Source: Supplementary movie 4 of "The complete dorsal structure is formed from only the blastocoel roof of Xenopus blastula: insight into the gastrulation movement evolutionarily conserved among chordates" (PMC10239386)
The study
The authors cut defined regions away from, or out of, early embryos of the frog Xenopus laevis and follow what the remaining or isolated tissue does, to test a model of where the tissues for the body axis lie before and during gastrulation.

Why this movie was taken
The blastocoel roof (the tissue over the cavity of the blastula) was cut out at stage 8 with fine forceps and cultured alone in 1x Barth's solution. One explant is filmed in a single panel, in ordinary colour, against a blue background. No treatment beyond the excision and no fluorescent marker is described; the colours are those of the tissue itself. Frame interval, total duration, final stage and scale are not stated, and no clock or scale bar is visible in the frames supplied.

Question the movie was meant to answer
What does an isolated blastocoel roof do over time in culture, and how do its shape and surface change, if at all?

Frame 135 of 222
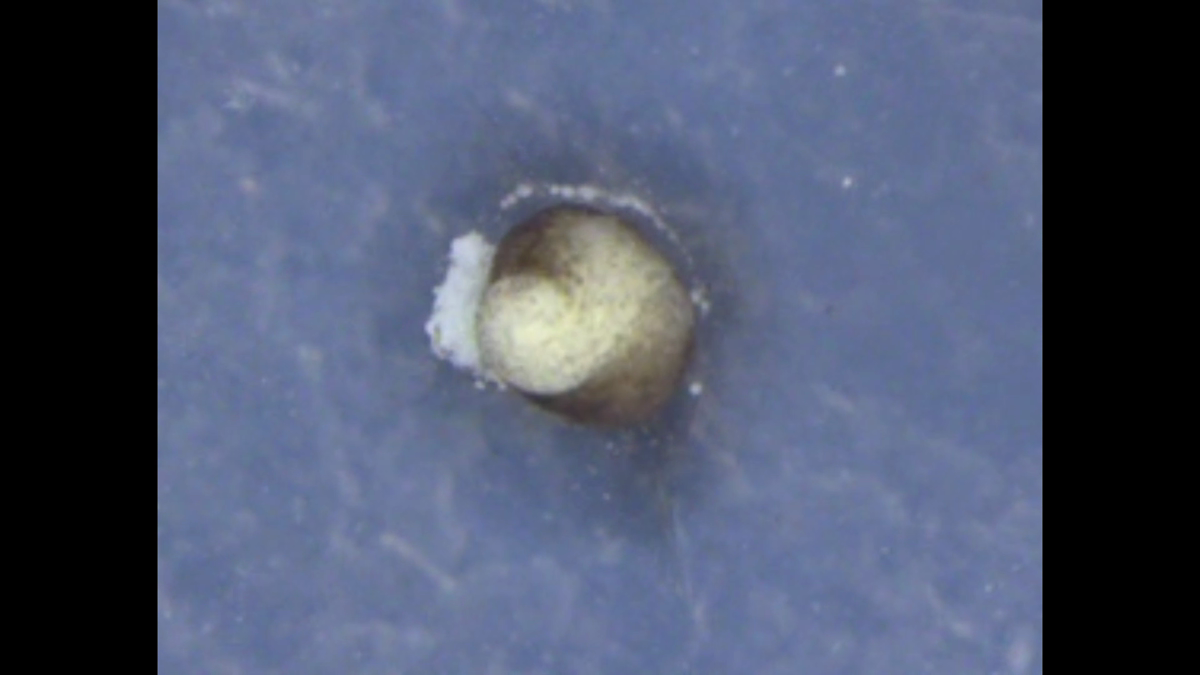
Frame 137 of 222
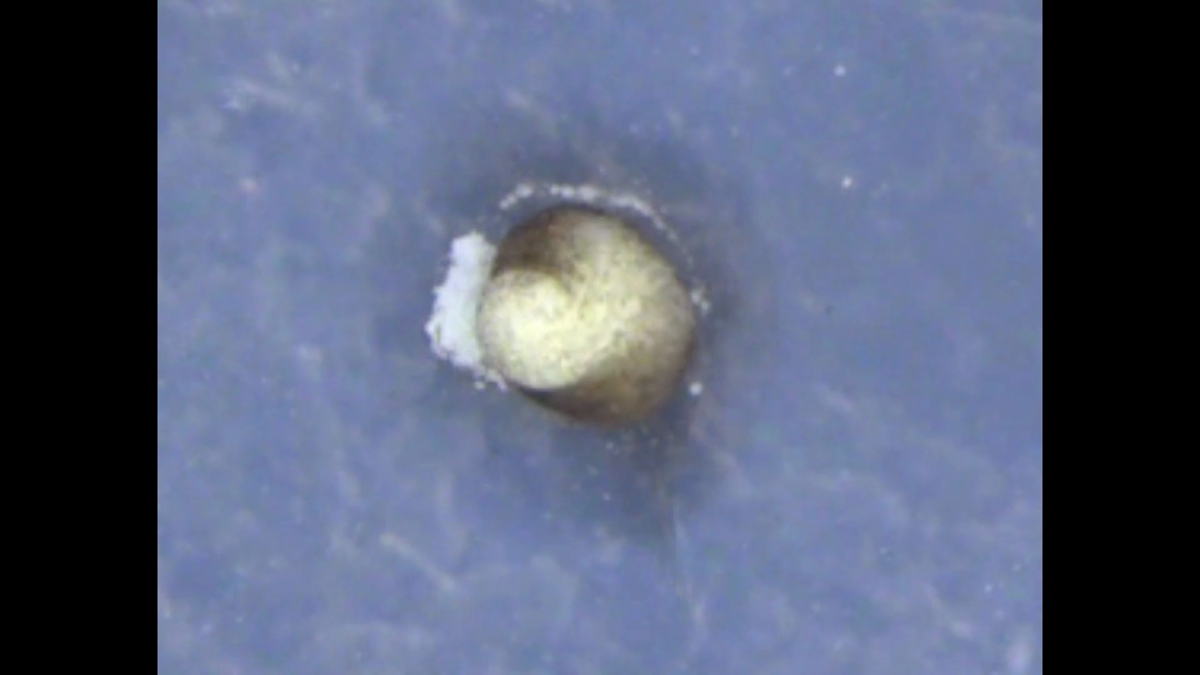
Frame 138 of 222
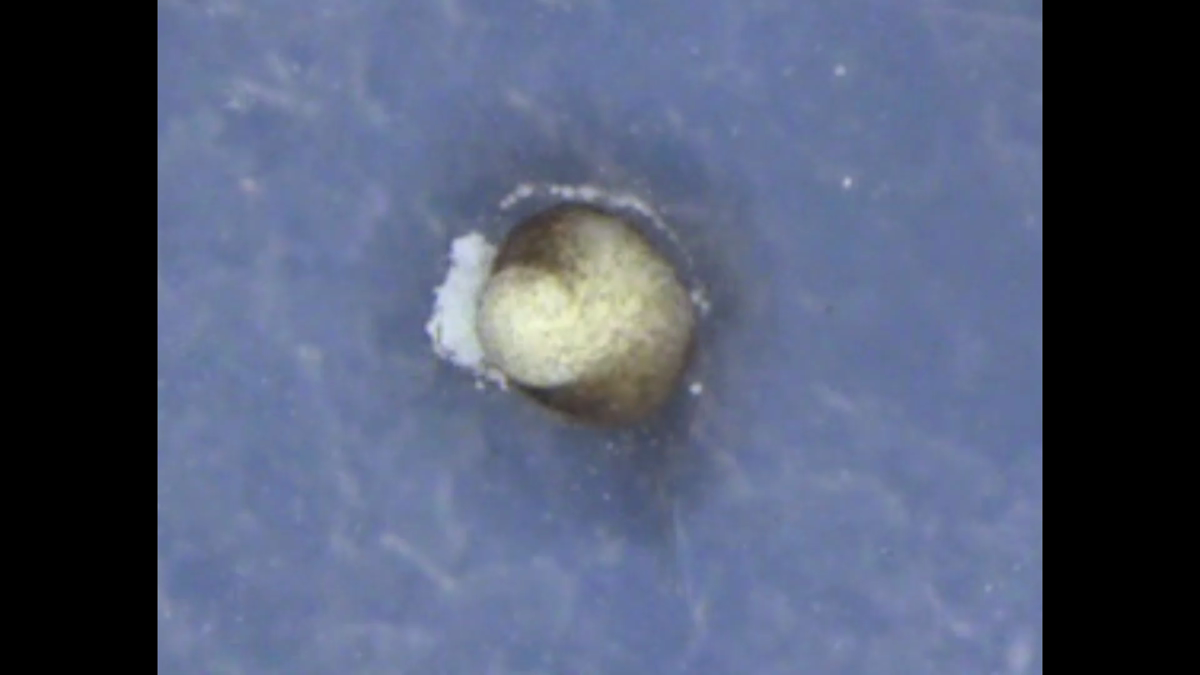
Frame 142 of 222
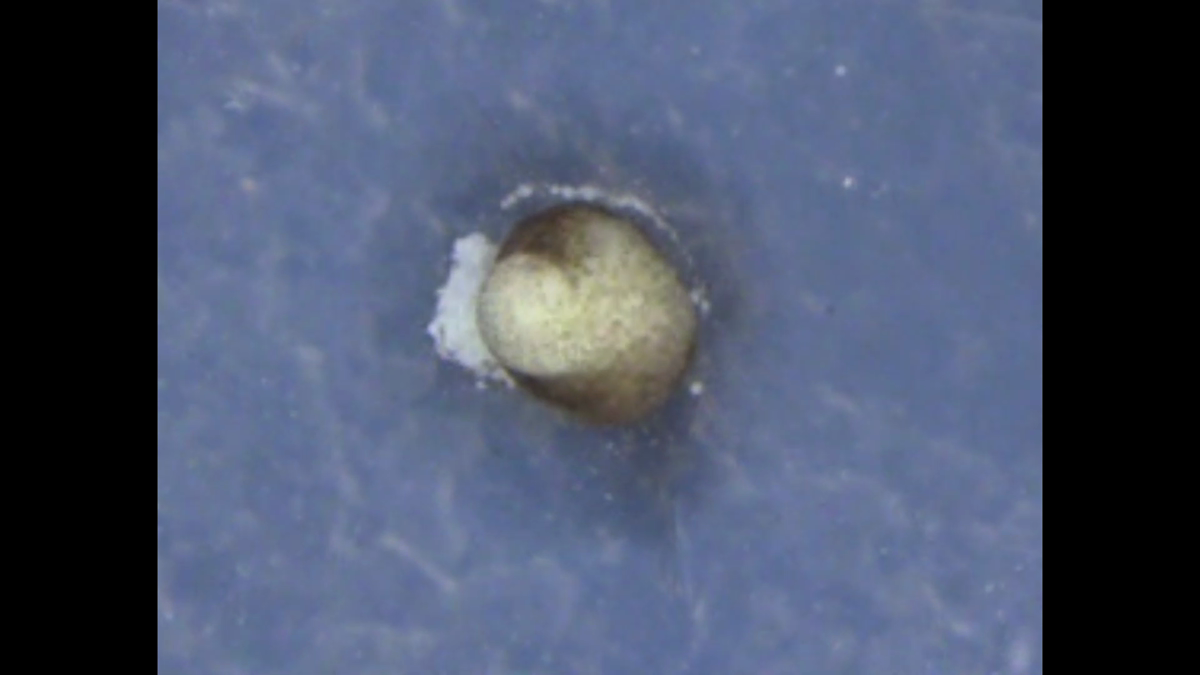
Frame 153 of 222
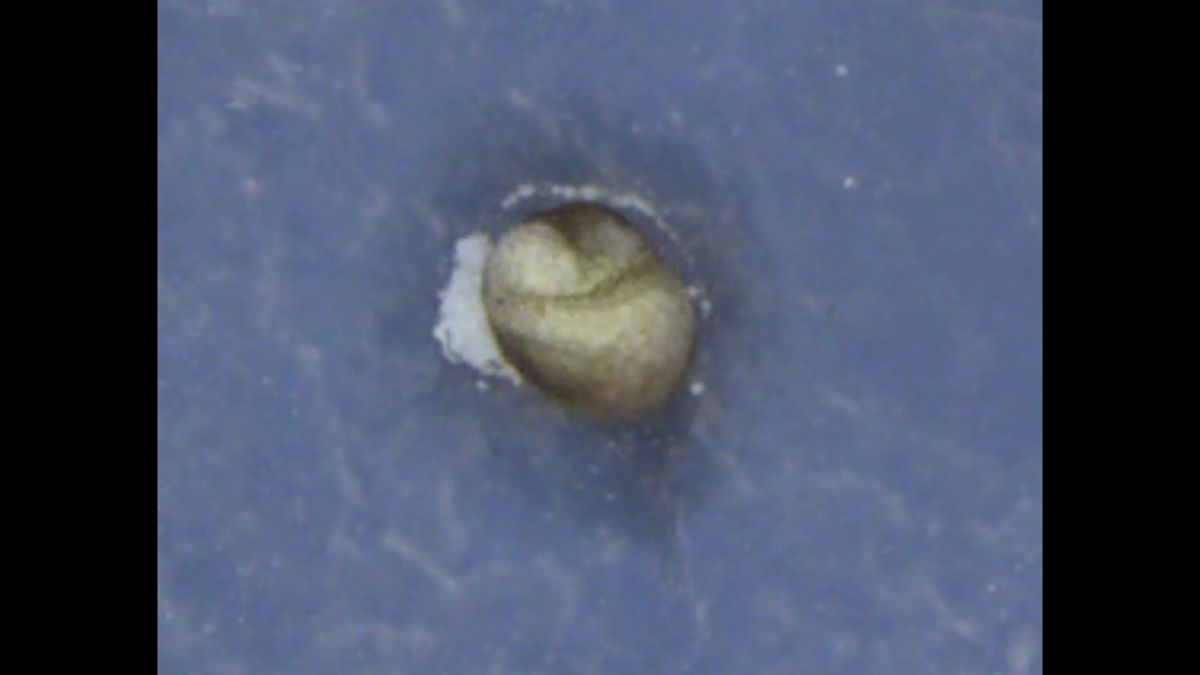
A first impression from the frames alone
A continuous groove lined with dark flecks forms within previously smooth epithelium. Seen: a faint line of flecks appears by about 146, is a continuous dark crease by 152-153 and a deep furrow by 158, in tissue already in view. It runs roughly along the direction in which the pale band had earlier been drawn out. Established: apical constriction concentrates pigment in bottle cells and neural hinge cells, and a neural groove runs parallel to the axis of extension. Inference: this could be a neural-like or blastopore-like fold in an isolated roof, or a compression wrinkle between tissues moving at different speeds. It is much faster than the earlier remodelling.

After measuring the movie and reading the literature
A groove folds inward in frog tissue explant
In the one filmed roof cut from an early frog embryo, a dark-lined groove forms within about ten frames and one side comes to overhang the other, most likely one of the normal infoldings (gastrulation or neural) that the authors already report for such explants.

What cannot be tested comes first. The movie shows one roof explant, with no sections, markers, scale or frame interval, and no other movie shows this operation. Which fold this is, and what drives it, stays open.

The groove itself is real, in 1 of 1 explants. Within a pale sector that had already been drawn out and curled, flecks line up at 146-148, a continuous line forms by 151-152 and a sharp furrow by 154-158. Contrast along the line rises from ordinary texture (0.5-10.6 grey levels, 134-147) to about 31 at 154-156; a parallel line 32 px below stays below zero at 150 and 158, though it reached 10.6 at 142, so onset earlier than about 148 is not secure. Drift is 0.3 px or less, and the brightness step and stage jump lie outside the event.

Afterwards the lower side looks like a rounded lip, and the pale bulge sits in a dark-rimmed recess. Visible pale area above the line falls from 5072 to 569 px between 146 and 166, but the whole surface is moving up and rolling, so this does not show tissue going inside. Tissue 20 px below gains on tissue 20 px above in 9 of 11 two-frame steps (52 of 73 column-steps from 150). Closer in, the evidence goes the other way: within 6 px, dense flow has the upper side faster in 8 of 8 steps. Foreshortening could also create the gain. After 185 the outline rounds up and the recess leaves view; closure is not seen.

I favour a blastopore-like infolding, at less than even odds (45%). The rim resembles movie 2's blastopore, and if movies share an interval, the event falls near gastrulation onset; both are inferences. A neural groove is a strong rival: the paper reports neural folds for these explants, and 3 of 4 other movies show neural lines or grooves. The one groove measured, in movie 3, deepened over about 50 frames rather than eight. A compression crease is also possible. Pigment concentration by apical constriction is untested: no cells are resolved, and shadow or crowded flecks look the same.

The source paper already reports a small blastopore, neural plate and neural fold in these explants, citing this movie; Fig. 5 shows only end-stage tailbuds. A pigment line followed by infolding is standard at the blastopore. What is left is only the timing and shape of one unnamed groove. The movie ends on a rounded mass with a small knob. A sound observation, ordinary in kind.

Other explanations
(1) Neural groove or fold, about 33%. For: the paper says neural plate and fold formed in these explants and cites this movie; neural folds or grooves appear in 3 of 4 other movies; the groove runs roughly along the earlier drawn-out band; at about 5 min per frame it would be neurula stage. Against: on the same kind of measure the one groove compared (movie 3) deepens over about 50 frames (11.2 at 108 to 33.9 at 156) and then fades as the folds close (11.1 at 198), against about 8 frames here; one comparison, interval unknown. Here one side overhangs. (2) Passive compression crease, about 20%. For: tissue 20 px below approaches tissue 20 px above in 9 of 11 steps, including the 3 steps 144-150 as the groove appears; abrupt onset; rolling explant. Against: lasting overhang and a dark lining, though shadow and crowded flecks look alike. (3) Imaging artefact or change of view alone, about 2%: drift is 0.3 px or less and the line forms in tissue already in view.

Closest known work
PMC10239386 (source, opened) is nearest: same explant, blastopore, neural plate and fold reported in words. Left over: the timing and shape of this one groove in the movie, and which fold it is. PMC4402005 (passages read): blastopore appearance defined by a pigment line of accumulated bottle cells, in whole embryos. PMC9064293 (passages read): pigment line, then depression and involution, lips covering the marginal boundary; whole embryos and sandwich explants. PMC5896886 (passages read): convergence forces in marginal-zone explants, no roof explant. PMC10733383 (abstract only, not opened): apical constriction at neural hinges.

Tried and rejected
Column-wise valley search and column-500 flow: followed the pale/brown edge and background, discarded. Dense flow before 150: erratic, partly the brightness step; replaced by block matching. Dense flow within 6 px of the line contradicts convergence in 8 of 8 steps; kept as contrary evidence. Point tracks over 120-162: unreliable at edges, not used. Earlier idea that pale tissue is shown to pass beneath the lip: withdrawn, since rolling explains the loss of area equally. Searches found no closer paper than the source.

